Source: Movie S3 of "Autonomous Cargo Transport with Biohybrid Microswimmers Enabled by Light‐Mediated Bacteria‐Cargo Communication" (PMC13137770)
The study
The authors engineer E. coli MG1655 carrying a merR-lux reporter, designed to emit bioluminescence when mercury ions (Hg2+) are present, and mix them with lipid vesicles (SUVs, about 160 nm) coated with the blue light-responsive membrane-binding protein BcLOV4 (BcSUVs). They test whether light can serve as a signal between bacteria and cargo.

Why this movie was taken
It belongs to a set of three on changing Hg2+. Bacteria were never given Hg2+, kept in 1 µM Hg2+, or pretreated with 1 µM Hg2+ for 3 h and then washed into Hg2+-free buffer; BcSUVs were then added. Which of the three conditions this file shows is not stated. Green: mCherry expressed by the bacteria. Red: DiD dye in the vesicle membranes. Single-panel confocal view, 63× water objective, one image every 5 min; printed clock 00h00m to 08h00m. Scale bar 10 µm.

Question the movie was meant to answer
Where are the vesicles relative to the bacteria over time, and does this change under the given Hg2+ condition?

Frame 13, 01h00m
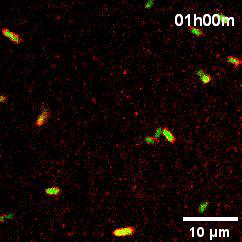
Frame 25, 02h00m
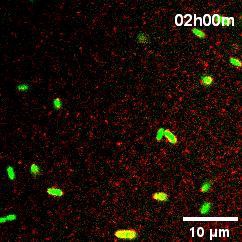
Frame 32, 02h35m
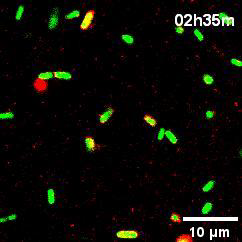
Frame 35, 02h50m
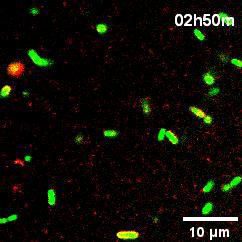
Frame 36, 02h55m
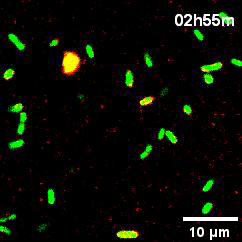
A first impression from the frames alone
Adjacent bacteria load and retain vesicles very differently. Frames: one member of the touching pair carries a DiD rim around 1-2 h while its neighbour is almost bare, and the bottom rod keeps a coat hours after other fixed cells lose theirs. Inference: light from one cell should also reach its touching neighbour, so shared light alone does not explain this. Differences in envelope state, each cell's own emission, or vesicle encounter before settling could; the bare pair member also sits less well in focus, but it remains bare when its mCherry is full.

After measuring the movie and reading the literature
One bacterium coated with vesicles, its neighbour bare
After mercury was washed out, one of two touching bacteria stayed coated with dyed vesicles for about two and a half hours while its neighbour looked bare, and one large cell kept its coat for hours longer; the differences are visible, but they rest on one pair and one cell, and the movie cannot say why.

First, what is missing. The claim needs single-cell light, depth stacks, a permeability stain and uniform light on cells that cannot glow. None exists here. The one general test that could be run came out against it: apart from the settled pair, close neighbours differed strongly in only 5 of 58 pair-frames, and with constant mercury close neighbours were more alike than random ones.

What is seen is narrower. Mercury-sensing bacteria glow, and the glow makes vesicles stick. This file matches the mercury-washout row of Fig. 5C. In one settled pair, the right cell is coated and the left is bare in 8 of 8 measured frames between 1 and 2 h; the contrast fades and is gone after 3.3 h. With green held in the same range, the left cell has red 25, a bare cell's floor, while four other settled cells have 71-87. So blur alone is unlikely, but the green display saturates and bare cells are mostly the dimmer ones (rho 0.70, p 0.025, frames 19-23), so depth remains a serious rival. Before frame 15 the left cell is too dim to judge.

Over 10 settled cells, 5 are coated and 4 bare at 1.5-2.4 h. One of six fitted cells, the bottom rod, loses its coat in 4.4-4.7 h against 1.2-2.35 h for the rest, and it alone is still coated after 4.4 h. It is near bare at 8 h. One correction: the lower cell at lower right was coated early and lost it before coming into focus. The 4 h 50 min pair is a single frame.

Uneven loading also occurs with constant mercury, and 0 of 356 cell-frames are coated without mercury.

The cause is untested. My inference, about even odds, is a property of each cell: its light or its envelope. The paper's Fig. S7 already shows that vesicles load glowing cells and largely skip dark neighbours of another strain; Fig. S6 shows that vesicles without the light protein do not coat. Variable luminescence in clones, a critical light level for BcLOV4 and uneven liposome fusion are each known. The rod's red body would fit dye uptake, fusion or tilt.

The nearest known result is the source paper itself. What is left is a within-strain example: one pair, one rod. It is a modest new case of familiar cell-to-cell variation.

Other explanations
(a) DEPTH/FOCUS, 0.25 as main cause of the pair. For: rho 0.70, p 0.025 in frames 19-23, 0.74-0.75 early; the left cell drops out in frames 34, 44, 51, 55. Against: at held green it is at the floor while four cells are at 71-87. Green saturates, so held green is not proven equal depth.
(b) ENVELOPE DAMAGE, DYE UPTAKE OR FUSION, about 0.3 for the bottom rod, inside the cell-property class. For: red fills the body early, and one half of it at 5.5-6.5 h; cationic liposomes attach, hemifuse or fuse with different E. coli cells. Against: BcSUVs are DOPC/cholesterol; vesicles without BcLOV4 do not coat cells (Fig. S6); red nears the floor by 8 h; tilt would look alike.
(c) ENCOUNTER BEFORE SETTLING, 0.15. For: bottom rod arrives already bright at frames 10-11. Against for the pair: both members in place from the start.
(d) BLEACHING, <0.05. Against: fixed and other cells fade alike (37/41, 29/35, 28/32). A slightly larger share of the others stays >50 (0.14/0.25, 0.14/0.30), so a small bleaching part is not excluded.
(e) DISPLAY/CODEC, <0.05 for the pair; it makes the floor and clips the rod early.

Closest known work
Nearest: PMC13137770 (source, opened). Same: Fig. S7, neighbours loaded unequally; Fig. 5C, this very field. Differs: S7 compares luminescent and dark strains. Left as new: within one strain, one touching pair with unequal coats and one cell with slow release, followed over time. PMC3511230 (passages opened): clonal V. harveyi, two thirds luminous, the rest dark; no cargo, different control. PMC10755748 (passages opened): heterogeneous attachment/hemifusion/fusion of cationic liposomes on single E. coli; no light switch. PMC10793642 (passages opened): BcLOV4 needs a critical light level, dark half-life 18.5 s; beads and GUVs. PMC7141839 (passages opened): E. coli with nanoliposomes; no per-cell loading spread in the passages. PMC3532404 (passages opened): GFP-lux reporter, graded or bimodal promoters. PMC8614114 (abstract): lux alone cannot easily be read in single cells.

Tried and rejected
Generality of 'touching cells differ': came out against. 5 of 58 close-pair frames outside the settled pair; in main frames 13-26 near pairs 56 against 45 for random pairs (24-68), and 8 of those 12 are the settled pair; in other2 near pairs were more alike. Early fixed-mask reading of the left pair cell discarded because registration slid onto its neighbour; redone. Fits for cells already at the floor (left pair, both lower-right, left edge) are meaningless. No repeated frames. Bleaching and codec bleed considered (rivals d, e).

